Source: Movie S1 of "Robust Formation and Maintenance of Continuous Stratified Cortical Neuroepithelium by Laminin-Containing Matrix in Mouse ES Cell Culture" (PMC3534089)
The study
The authors let dissociated mouse ES cells reaggregate (about 5,000 cells per aggregate) and float in serum-free medium meant to favour forebrain differentiation. They test what added extracellular matrix protein, mainly laminin with entactin, does to the tissue.

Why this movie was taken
It is the basic live description of aggregates in the chemically defined medium with the Wnt inhibitor IWP2 and laminin/entactin. The cells are Foxg1::venus knock-in ES cells; Venus (green) reports expression of Foxg1, a telencephalic gene. Two parts: (a) bright-field DIC only, captioned days 1–5, one image per 30 min; (b) Venus fluorescence over bright-field DIC, captioned days 1–6, one per hour. The main text discusses part b up to day 8, so its exact days are unsure. Each part seems to have its own clock; its units are not stated (the last, 004:23, may be days:hours). For imaging, aggregates were held in 50% Matrigel. No scale bar is visible.

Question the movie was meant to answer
How do the shape and surface of an aggregate change over days in culture, and does Venus signal appear, when and where?

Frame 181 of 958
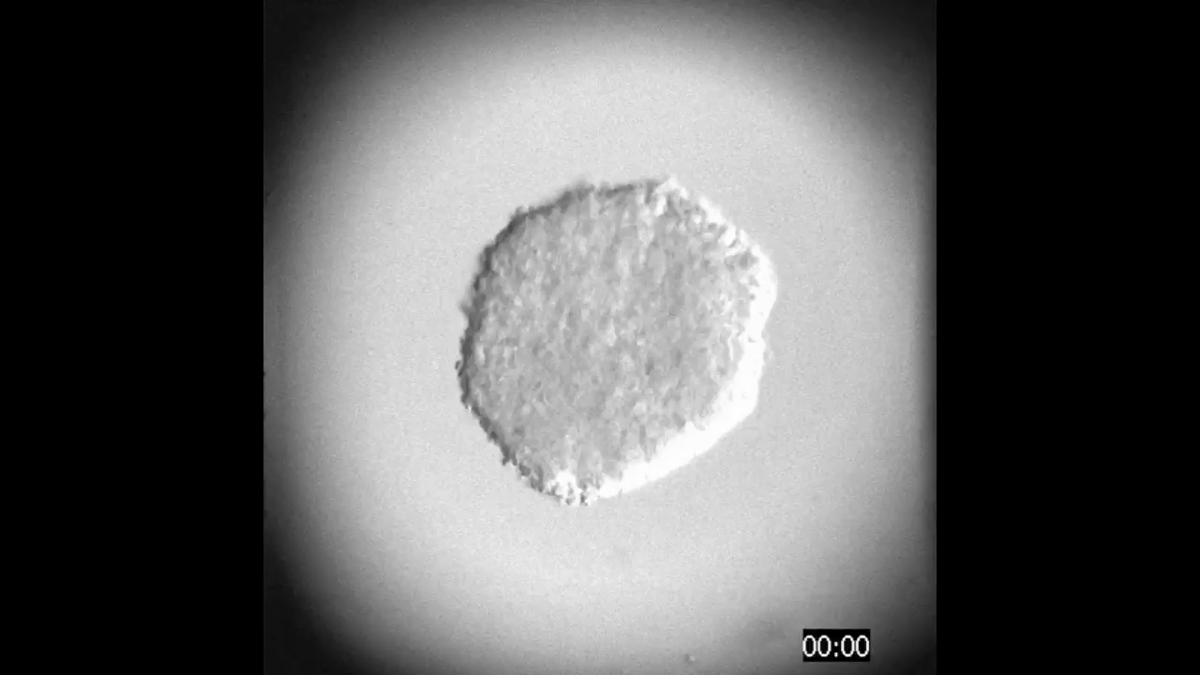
About 5,000 mouse ES cells have stuck to one another, mainly through E-cadherin as known from other work, and formed a single solid ball at the opening of the bright-field part, captioned day 1. In serum-free medium, ES cells pass through an epiblast-like state and tend toward neural fate. IWP2 blocks Porcupine, the enzyme that Wnt proteins need for secretion, and low Wnt favours anterior, forebrain identity. The added laminin comes with entactin (nidogen), a linker that binds laminin and can bridge it to collagen IV (PMC10972974). Laminin can bind integrins and dystroglycan on outer cells, giving them a basement-membrane-like cue for which side is basal; in other cultures, extracellular matrix proteins make ES cells form polarised rosettes (PMC3991392). The experiment asks whether such a cue helps a disordered cell mass become a polarised epithelium, and later whether Foxg1 switches on. The Matrigel holding the aggregate is itself rich in laminin, so it may add to the effect.

At 00:00 the aggregate is cohesive but unorganised. Its outline is roughly round with flattened stretches and corners, and small rounded cells roughen the margin, with a loose cluster at one end, so the surface cells have not yet smoothed into a continuous sheet. The interior is evenly granular, with no visible cavity or layering; the bright crescent is largely DIC shading, not an epithelium. Foxg1 cannot be judged here, because Venus is not shown in this part.

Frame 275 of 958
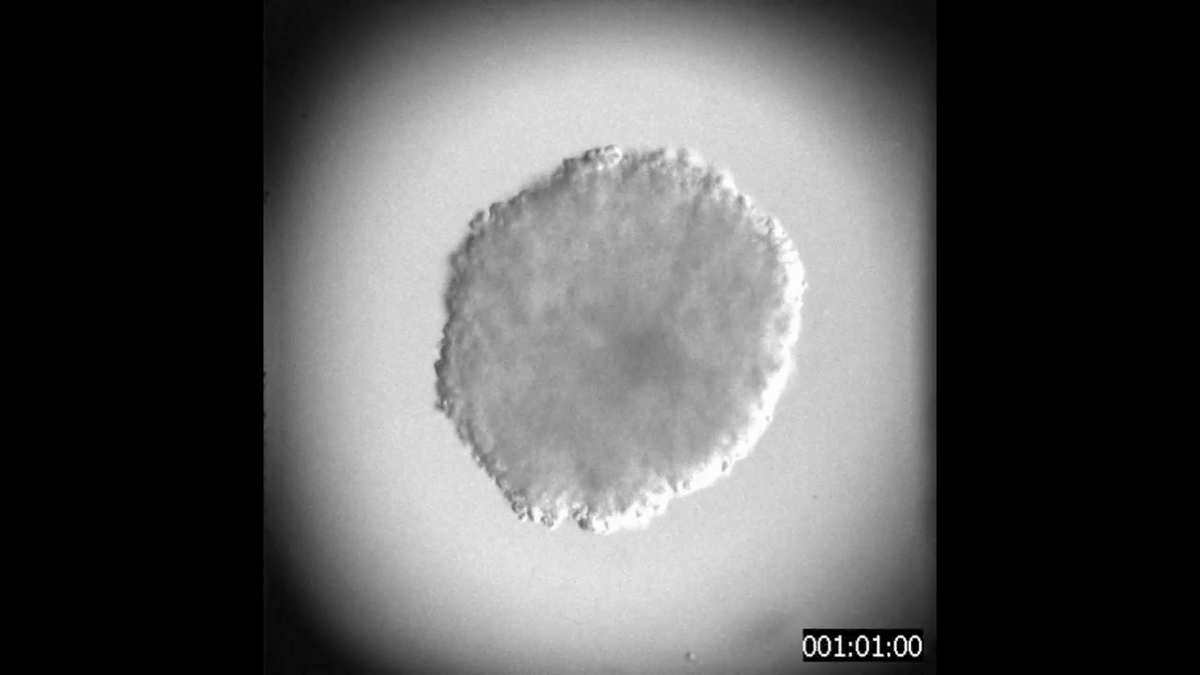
The aggregate is growing and rounding up over about 25 hours (the clock now appears to read days:hours:minutes), but it has not yet formed a visible epithelium. Its diameter rises gradually by 15–20%, roughly a 1.6-fold volume increase if it stays near-spherical, so proliferation probably outpaces cell loss. ES cells often double in under a day in other cultures, so some death or tighter packing may be offsetting division. The flattened side and its corners bulge into a smoother curve, as expected when cohesive cells rearrange under tissue surface tension.

Individual cells lose their crisp outlines within the first hours, consistent with tighter cell contacts, though thicker tissue or a focus shift could do the same. From mid-interval a diffuse dark zone develops near the centre and persists; it may be a denser or thicker core, or accumulating dying cells, and it has no lumen-like boundary. Rounded cells still stud the margin, so any laminin-driven polarity has not yet produced a continuous smooth surface.

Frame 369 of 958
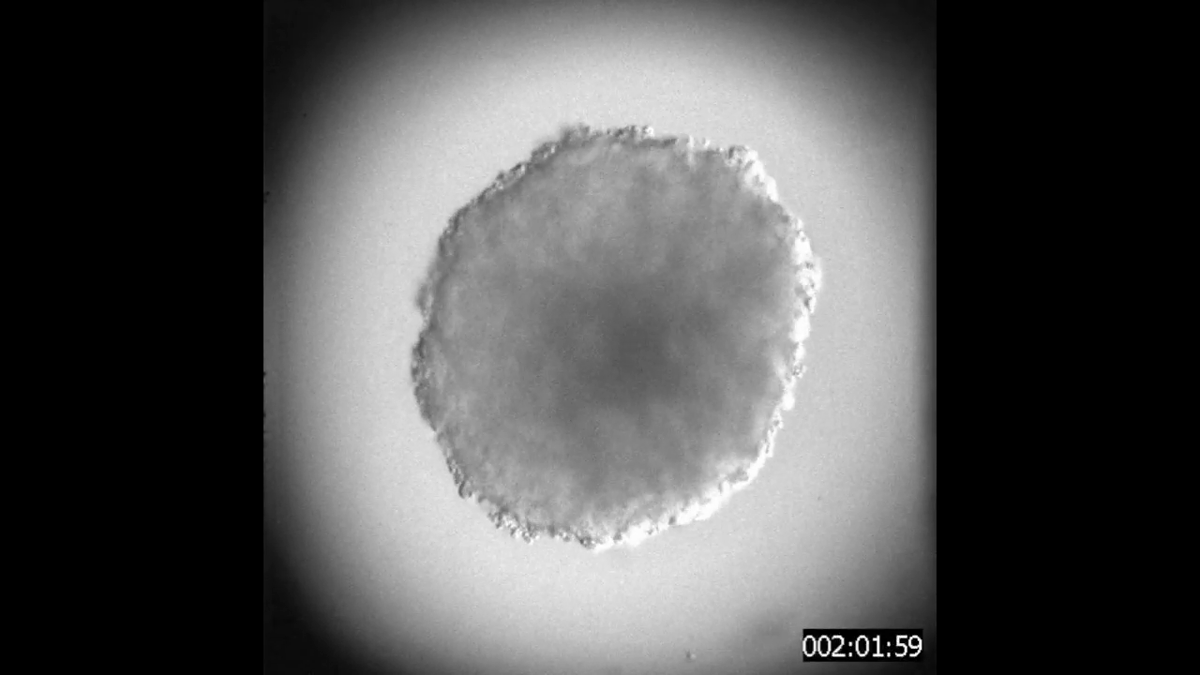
The aggregate keeps growing, but more slowly, while its core and outer tissue become increasingly distinct. Its diameter rises by about 10% over 25 hours, roughly a 1.3-fold volume gain if near-spherical, against about 1.6-fold before. Division may be slowing as cells leave pluripotency, or more cells may be dying or packing tighter.

The central dark zone steadily widens and deepens, leaving a paler outer zone. Thicker tissue would darken the centre, but dying or compacted cells may add to it. In embryoid bodies, interior cells without basement membrane contact often die while outer cells in contact with it survive. No cavity is visible here, so that remains a guess.

Surface cells are beginning to even out locally: along the formerly flattened side, coarse rounded cells give way to a thinner, more continuous rim as the corners round off. A notch on another side opens mid-interval and then shallows, showing the surface can still remodel. Rounded cells persist elsewhere, so a complete epithelium is not yet evident.

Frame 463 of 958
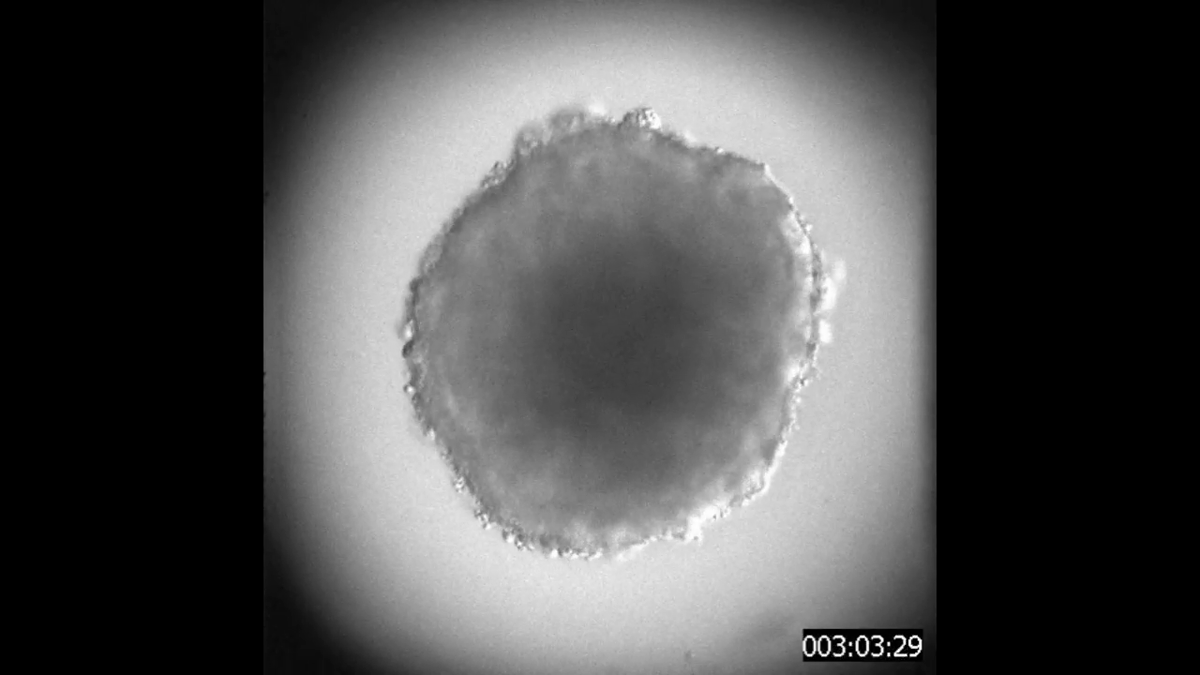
The outer tissue is now consolidating more than it is growing. Diameter rises only about 3–4% in roughly 25 hours, about a 1.1-fold volume gain if near-spherical, so division is probably nearly balanced by cell loss and tighter packing.

Surface cells are sorting into a compact margin and loose outsiders. The coarse, beaded edge gives way over much of the circumference to a thinner, sharper boundary. Meanwhile, rounded or blurred clumps gradually come to stand outside it at two places. These may be dying or poorly adherent cells excluded as their neighbours tighten junctions; cells settling on the surface could look similar. A continuous boundary is what an epithelium anchored to laminin would give, but DIC does not show polarity, and parts of the margin remain beaded.

The core darkens and broadens steadily, far more than this small growth should cause by thickness alone. That favours compaction or dying cells, although a paler outer band still has no clear inner border and no lumen is visible.

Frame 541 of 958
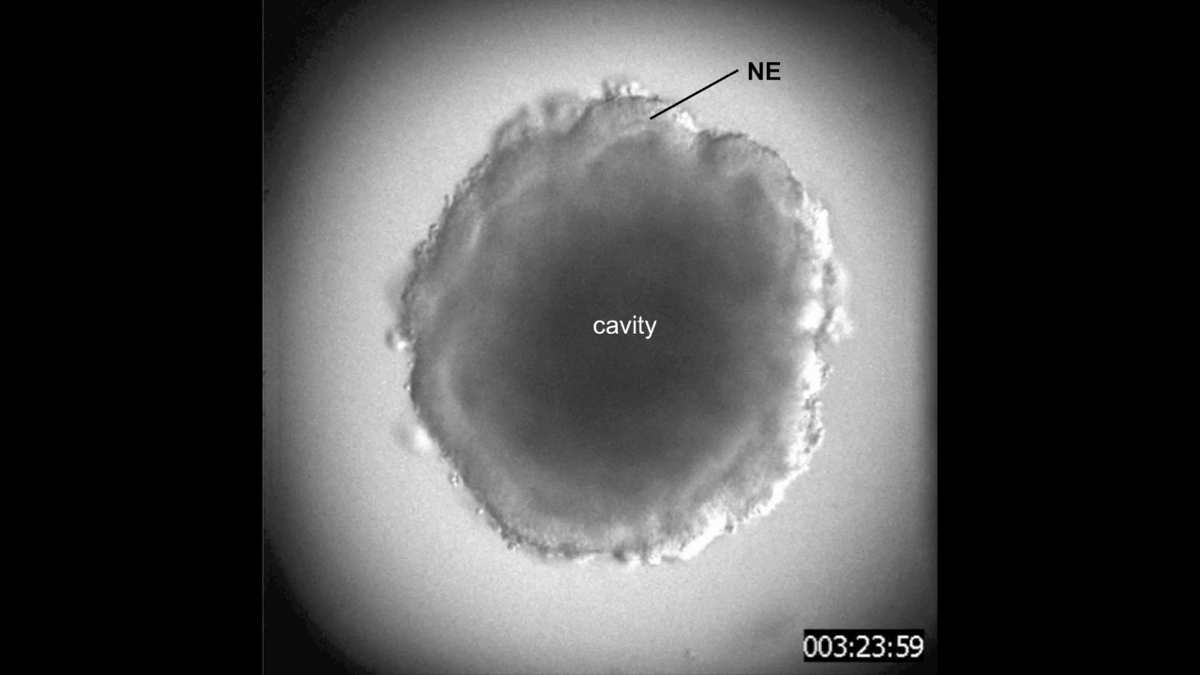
The outer cells have organised into a distinct layer, which the authors label neuroepithelium (NE), around a centre they label cavity. A faint inner border emerges along one flank after the first several hours, sharpens, and by the end can be traced along several arcs. It sets off a band just under a tenth of the aggregate's diameter, still unclear elsewhere.

Outer cells have probably elongated and aligned, with their basal sides on laminin and their apical sides, joined by junctions, along this new inner border. DIC shows the layering, not polarity, but the study's other movie supports this orientation at a later stage: on days 7.5–8.8 labelled progenitors span the neuroepithelium, with the basal side outward and the apical side facing an inner space. The core stays dark and lacks an obvious clear lumen, so the cavity may hold dying cells or debris that separated from the layer, or a lumen may be hidden by the tissue above and below it. Cell death is not the only route: mouse epiblast opens its cavity by polarising, without needing apoptosis (PMC3991392).

Growth has not stopped. The tissue widens by about 4–6% in roughly 20 hours, at least as fast as in the interval before, so the new layer is probably still proliferating. Late on the sheet bulges into a dome beneath the loose outer cells, and the dip beside it deepens. Local proliferation or buckling of an expanding epithelium could cause this.

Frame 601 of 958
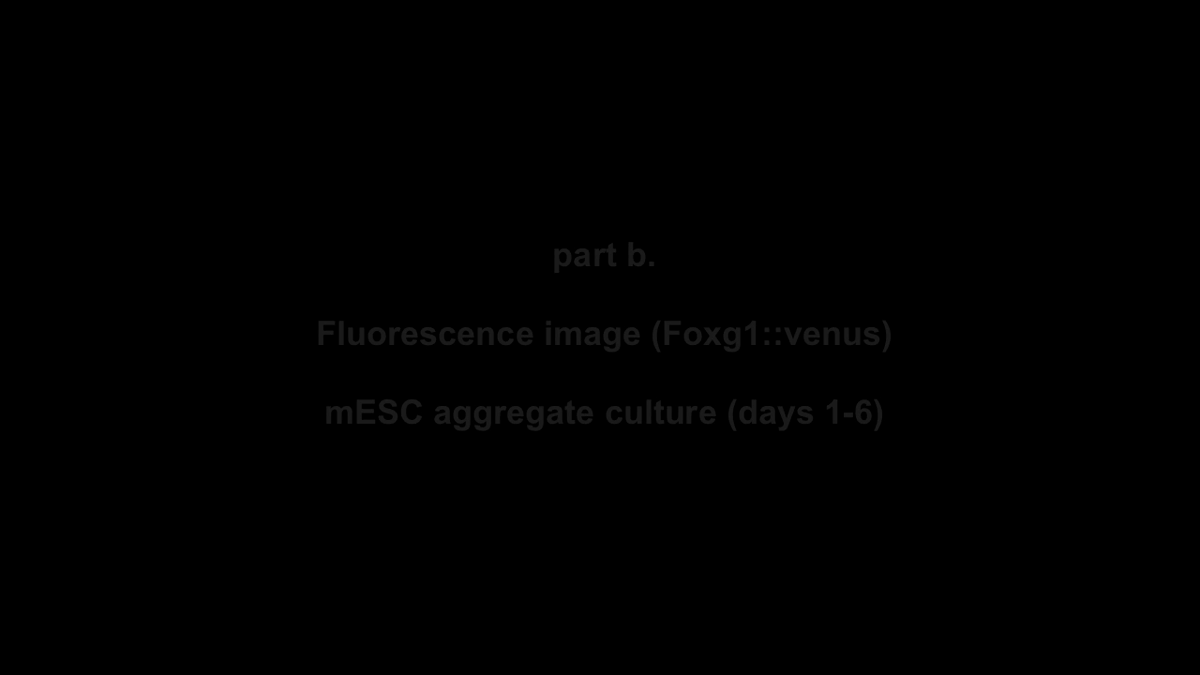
No tissue is visible here, because this is the title card for part b, so it adds nothing on how the aggregate behaves. Part a leaves the aggregate with an outer layer labelled neuroepithelium, but shape alone cannot say which brain region those cells are becoming.

Part b can address that through Foxg1, a transcription factor that, in embryos, marks early telencephalic progenitors and keeps them dividing. It is not wholly exclusive to them, since the nasal side of the optic cup and the optic stalk also express it (PMC5559767), so Venus is strong but not conclusive evidence of telencephalon. Venus is made from the Foxg1 locus, so its signal should report when cells switch the gene on, a little late because protein must accumulate and fold. Venus is stable, so its persistence would not prove continuing transcription.

If low Wnt has steered the epithelium toward forebrain, Venus should appear in the outer layer, probably after that layer forms. Early or scattered signal would argue against that order. Part b may show a different aggregate, so its timing should not be joined directly to part a.

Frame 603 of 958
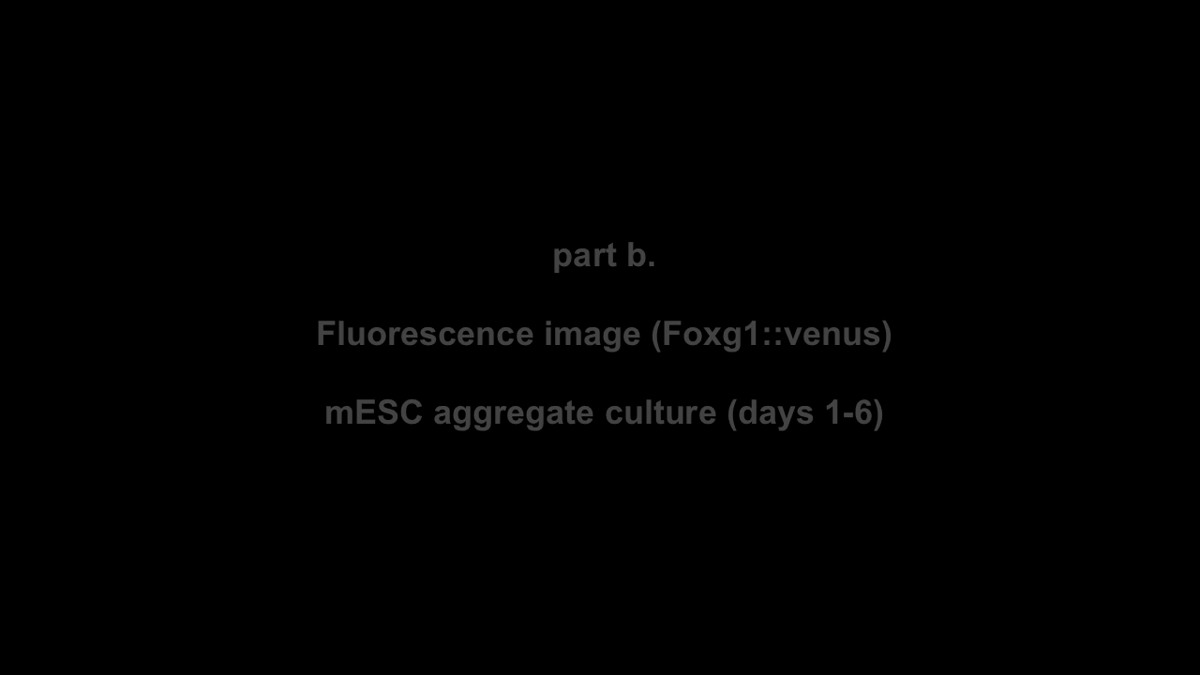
The aggregate is still not in view: the title card for part b is only fading in, so neither the tissue nor Foxg1 has been observed to change, and the brightening lettering says nothing about Venus.

The card does give a caption of days 1–6, which would start this recording before a neuroepithelium is expected and run about a day beyond part a's caption. If that holds, the first images should show an aggregate of unpatterned cells with little or no Venus, which would serve as the baseline for background fluorescence. Dying cells and dense cores can autofluoresce, so weak, diffuse central signal would be poor evidence for Foxg1, whereas signal that rises within the outer layer would be much stronger evidence.

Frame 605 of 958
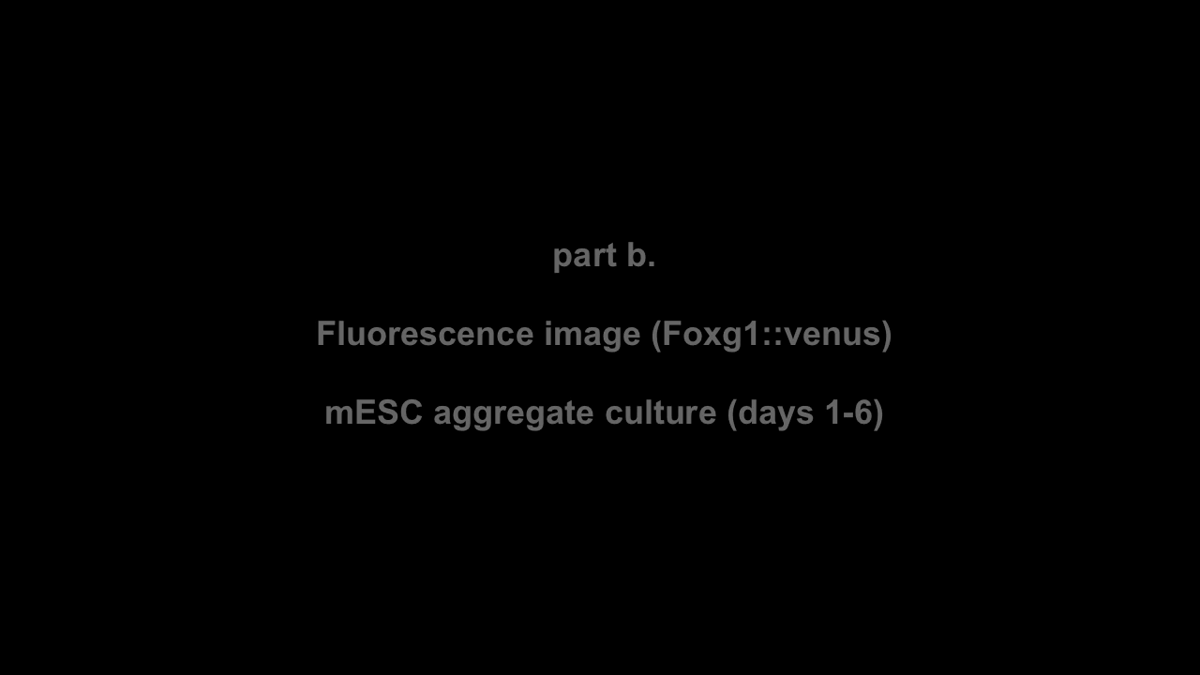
The aggregate is still hidden behind the part b title card, so this interval shows no change in the tissue or in Foxg1 and leaves the earlier expectations untested. No culture time can be read from it either.

When cells do appear, the pattern of Venus will matter as much as its timing. Foxg1 is switched on cell by cell: in embryos, anterior neural cells need both low Wnt and signals such as FGF8 to express it. IWP2 supplies only the first condition, by blocking Wnt secretion, so any FGF would have to come from the cells themselves. If that local signalling is uneven, Venus would probably begin in patches of the outer epithelium and spread or strengthen. A near-simultaneous rise around the whole layer would instead suggest that cells throughout it become competent together.

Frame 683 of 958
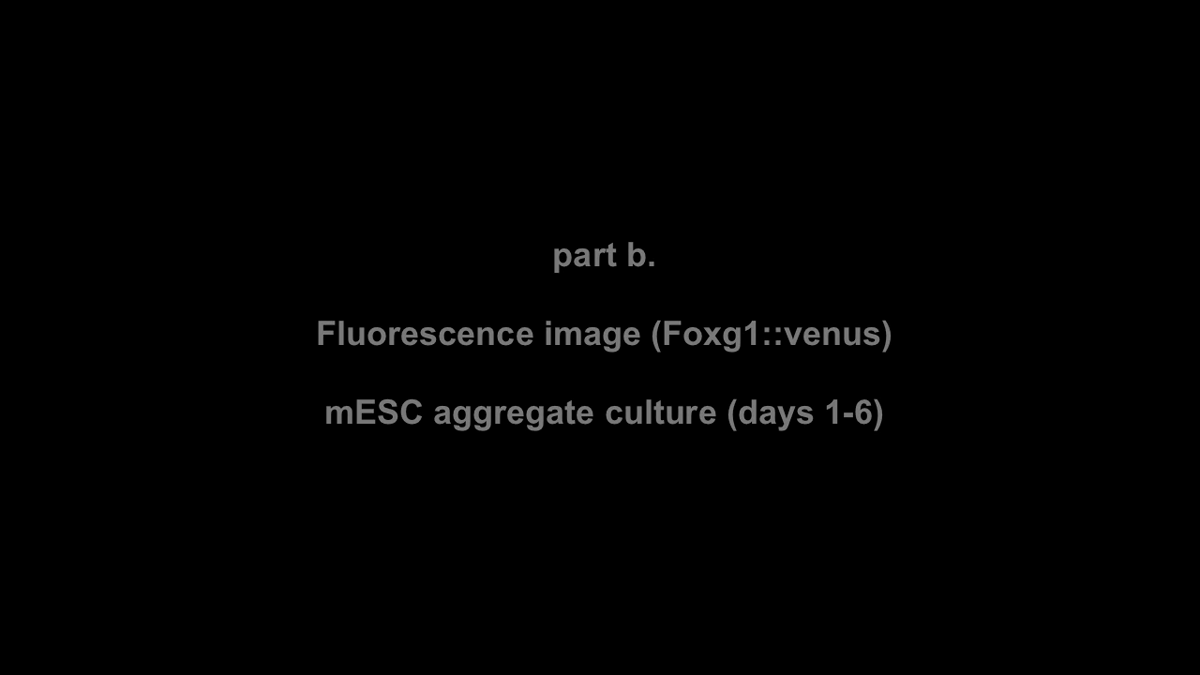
The aggregate has still not come into view: the part b title card reaches full brightness and then begins to fade, so neither the tissue nor Foxg1 can be said to have changed, and no culture time has been shown to pass.

One point will matter for reading the first images. In embryos and in other ES cell cultures, cells become neural first, switching on genes such as Sox1, and take on telencephalic identity with Foxg1 only later. An outer layer without Venus could therefore already be neuroepithelium that has not yet been regionalised, or could have taken another fate, such as a more posterior or retinal one. Only the later rise of Venus, or its continued absence, could help separate these possibilities.

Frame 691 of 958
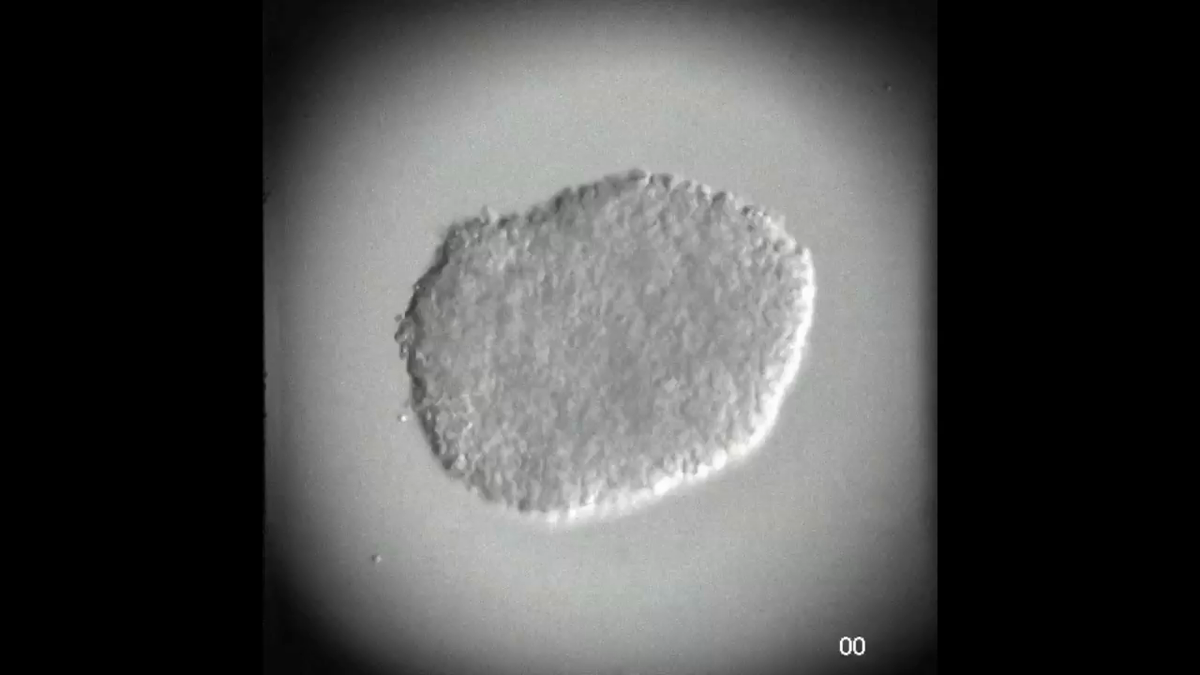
At the start of part b, the ES cells have joined into a cohesive aggregate but show no detectable Foxg1 expression: no Venus signal stands out anywhere at clock 00. This is expected if the cells are still pluripotent or epiblast-like, since they would need to become neural and then anterior before switching Foxg1 on. A few weakly expressing cells could still fall below the overlay's display threshold. The core also shows no obvious autofluorescence, giving a clean baseline for later signal.

The cells have not yet organised into an epithelium. Individual rounded cells bead the margin, a few cling loosely outside it, and the interior is evenly granular with no inner border or cavity; the bright edge is DIC shading, not Venus. The aggregate is oval, with a shallow dent, so surface tension has probably not had time to round it up. Its state closely resembles the start of part a, which supports an early, pre-neuroepithelial stage.

